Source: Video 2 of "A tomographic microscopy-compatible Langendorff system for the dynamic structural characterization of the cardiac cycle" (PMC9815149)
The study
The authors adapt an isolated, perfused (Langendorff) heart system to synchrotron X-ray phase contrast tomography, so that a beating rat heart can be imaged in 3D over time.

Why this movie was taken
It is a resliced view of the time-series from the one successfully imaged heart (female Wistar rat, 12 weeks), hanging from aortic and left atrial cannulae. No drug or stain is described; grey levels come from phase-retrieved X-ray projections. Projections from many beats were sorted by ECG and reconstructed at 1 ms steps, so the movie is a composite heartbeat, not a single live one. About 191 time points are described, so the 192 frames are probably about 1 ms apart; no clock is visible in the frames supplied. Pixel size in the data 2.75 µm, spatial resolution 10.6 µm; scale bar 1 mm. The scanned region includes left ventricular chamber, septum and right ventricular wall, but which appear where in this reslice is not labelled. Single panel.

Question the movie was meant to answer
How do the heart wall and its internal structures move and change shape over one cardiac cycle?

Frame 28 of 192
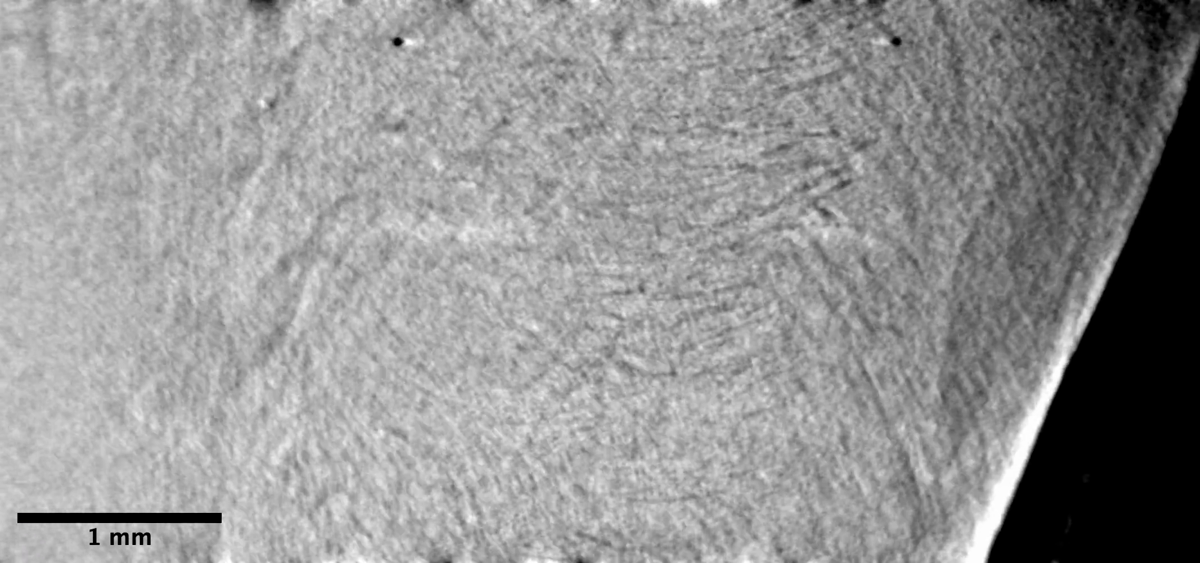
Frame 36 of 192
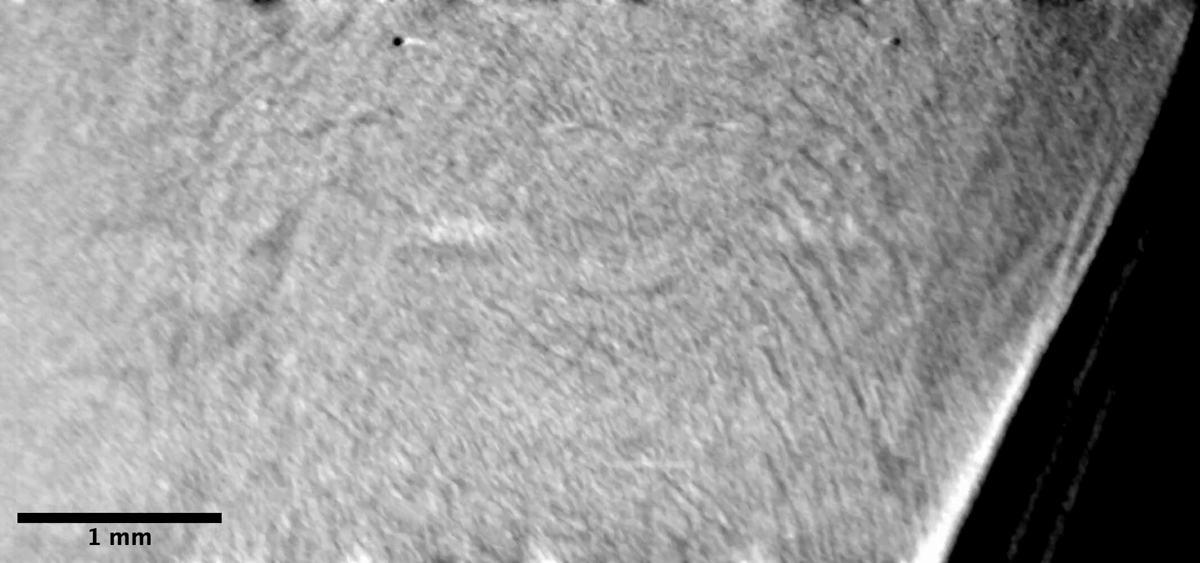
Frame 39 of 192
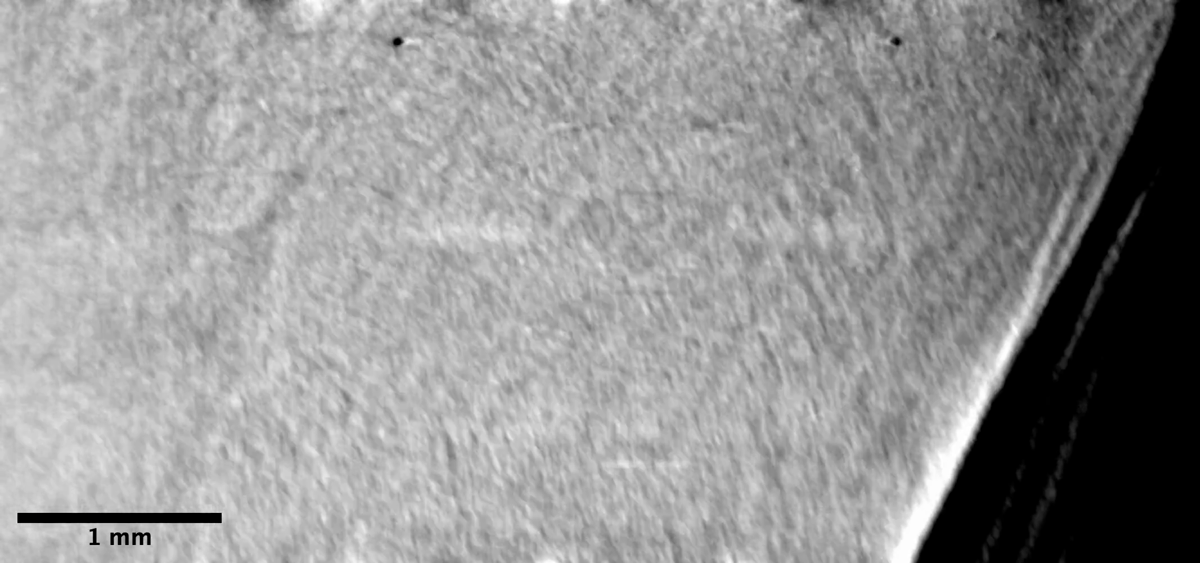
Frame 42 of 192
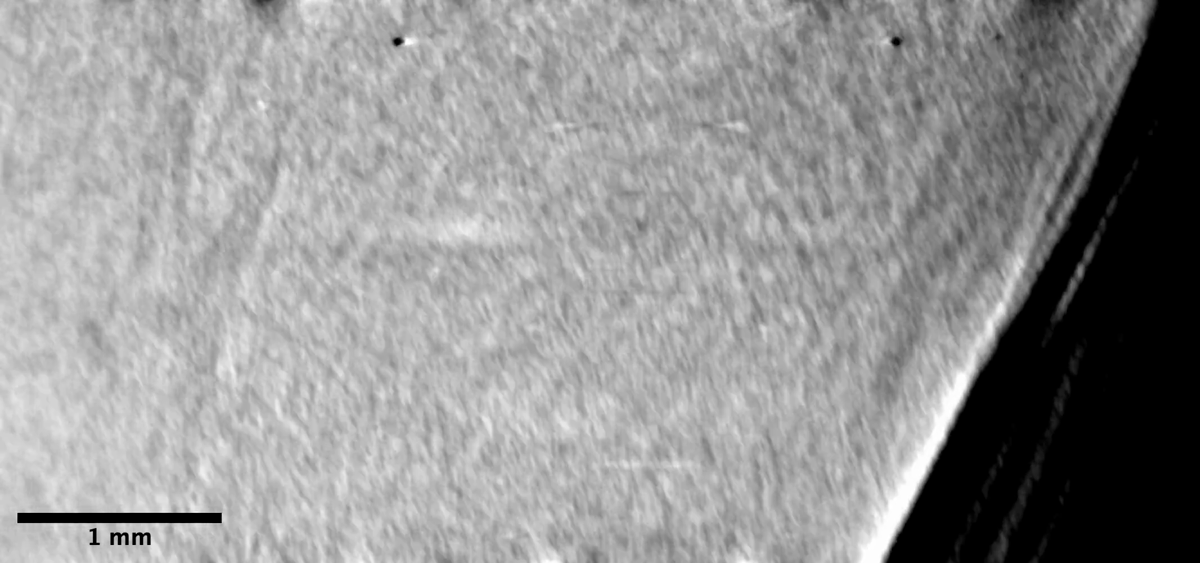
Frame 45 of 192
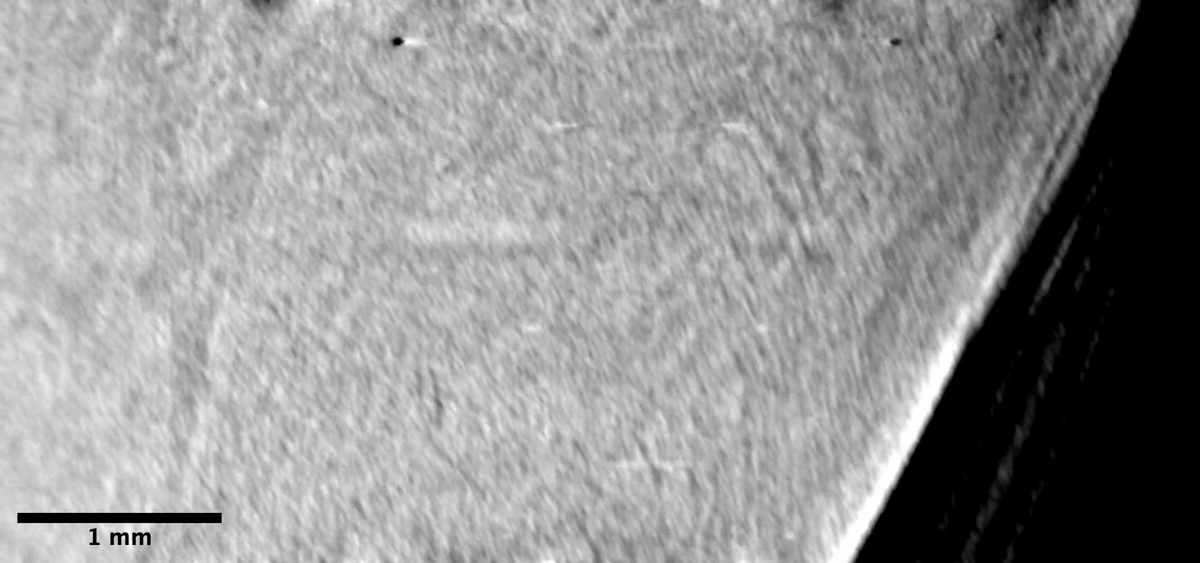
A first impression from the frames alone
The wall does not retrace its path: interior and tilt differ at the same surface position. Seen: the lower end of the surface stands at nearly the same place in frames 28 and 175, yet the less dense band under it is broad in 28 and narrow in 175, and the clefts differ. The lower end is also close in frames 36 and 170, but the wall is more tilted in 36 and the upper corner is notched only in 170. Frames 48 and 109-115 also match roughly in position, but the nested arch is far more developed in 109-115. Inference: the tissue follows a loop, with twist and through-plane motion out of phase with inward travel. A simple planar pendulum swing would retrace the same states, so this is evidence against swing as the only cause. Different blur at different speeds accounts for some cleft differences but not for the band width or the notch.

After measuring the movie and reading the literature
Hanging heart returns by a different path
In the composite beat of one rat heart hanging from two tubes, the wall comes back along a different path from the one it took out, most simply because the heart moves and turns in three dimensions so a fixed image plane cuts different muscle on the two strokes.

The test that would settle the cause, 3D registration of paired volumes, cannot be run here, so cause is inferred; the path difference itself is seen, in one heart and one composite beat.

The surface does not retrace. At matched surface positions the tilt differs well beyond noise at 11 of 12 positions in the main movie and 7 of 7 in Video 1, a second view of the same beat. The sign changes along the stroke, so the plot is a crossed loop, which closes by the end of the beat. The less dense band reaches about 570 um deep in frame 28 and 400 um in 175. Frame 48 truly matches 104, not 109-115.

A changed interior at one surface position is not itself evidence of twist. Surface-matched pairs score about 0.20, but frames 28 and 34, on the same stroke, score only 0.30: tissue passes through the plane within milliseconds.

The motion is not planar. Inward travel turns once near frame 73; lengthwise motion turns near 50, 72, 103 and 157. In Video 1, with the surface excluded, the best outward match is away from the surface-matched frame for 7 of 8 inward frames (56/116, 0.26, against 56/89, 0.16; unrelated pairs 0.08-0.12), and all 8 need 4 to 8 degrees of turning. The exception is 65, near the turning point, and 44 is barely above floor. For frame 28 the best match, 177, is close to the surface match. So tissue does return, but turned and at another surface position for much of the stroke. That contradicts a planar pendulum as sole cause. It does not separate a three-dimensional swing from torsion. Rigid alignment brings outlines to about 10 um, but that fit is dominated by the bright surface and gave similar agreement for a poorly supported pair, 56/150, so it cannot exclude real strain.

The band is probably a coronary vessel cut at a changing chord, since the paper marks coronary vessels in Figure 3; emptying is not excluded. The notch, a speckled right-angled block with a nearly fixed edge, is more likely artefact or fluid than tissue.

The paper already attributes the motion to contraction plus swinging, with fast contraction and slow return, but none of its five figures plots a loop. Torsion-volume loops are known in human hearts (PMC4177166). What is left as new is a measurement of this loop in one preparation, with little biological weight until rigid motion is removed.

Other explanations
1. Real twist or strain hysteresis beyond rigid motion as the main cause: about 20%, and some deformation certainly occurs. For: RV cavity collapses and reopens; 4-8 deg rotation between strokes at matched interior is as expected from torsion as from whole-heart turning; curvature at matched surface height differs (7.2-9.1 vs 12.7-13.5 arbitrary units over the inner half, Video 1). Against: curvature used a fixed window on tissue that had moved; after one rigid move the outlines agree to a median of 8-12 um (worst 58 um) in 4 pairs and affine stretch is 4% or less. But that fit contains the bright surface, and it gave NCC 0.53 and similar outline agreement for 56/150, a pair with no interior support (0.31, at the floor of), so a check is non-specific and does not exclude deformation.
2. Band narrowing by vessel emptying or compression: about 25% that it contributes. Figure 3 labels coronary vessels with arrows in this region and Video 1 shows dark subepicardial patches; a plane cutting such a patch at another chord changes its width without emptying. That the band is one of these vessels is inferred. Not testable in one plane.
3. Gating, blur or reconstruction artefact as cause of the surface loop: about 5%. Against: smooth, closed, two views. Interior loss of likeness is partly blur and only 199 projections per time point. Notch: artefact or surface fluid about 75%.
4. Planar pendulum swing alone with a rigid wall: contradicted by the surface loop at 11 of 12 and 7 of 7 positions.

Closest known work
Nearest, opened: PMC9815149 (source): same heart, names contraction plus swinging, no loop measured.
PMC4177166 (opened around 'hysteresis'): human LV torsion-volume loop with measurable area; same idea of systole and diastole not retracing, but in vivo and torsion against volume.
PMC9114091 (opened around 'trajector'): heart-point motion as complex 3D trajectory with changing attitude; no stroke comparison.
PMC6224482 (opened around 'trajector'): surface tracking in isolated contracting hearts, optical.
Abstract openings only: PMC3559450 (torsional hysteresis), PMC2929230 (longitudinal and twisting LV motion).
Left as new: only the measured tilt loop and the shifted interior pairing in this one X-ray data set.

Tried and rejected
Locating the reslice inside Video 1: no distinct peak (0.505 vs 0.502), so its through-plane shift was not measured. Lengthwise offset at matched surface pairs: sign differs by region (28/175: +46, -91, +301 um), not used. Inward twin search in the main movie for frames 28, 37, 49: none above 0.18, floor 0.11-0.12; for frame 61 the best was 0.22; weak evidence since likeness fades in 6-9 ms anyway. A check correlation was mis-normalised (gave 1.08) and is replaced by; a first, finer version returned nothing. A check rigid fits are dominated by the surface. Video 1 first frame is duplicated with a double step near 32-33, so its early pairs are uncertain by one frame.

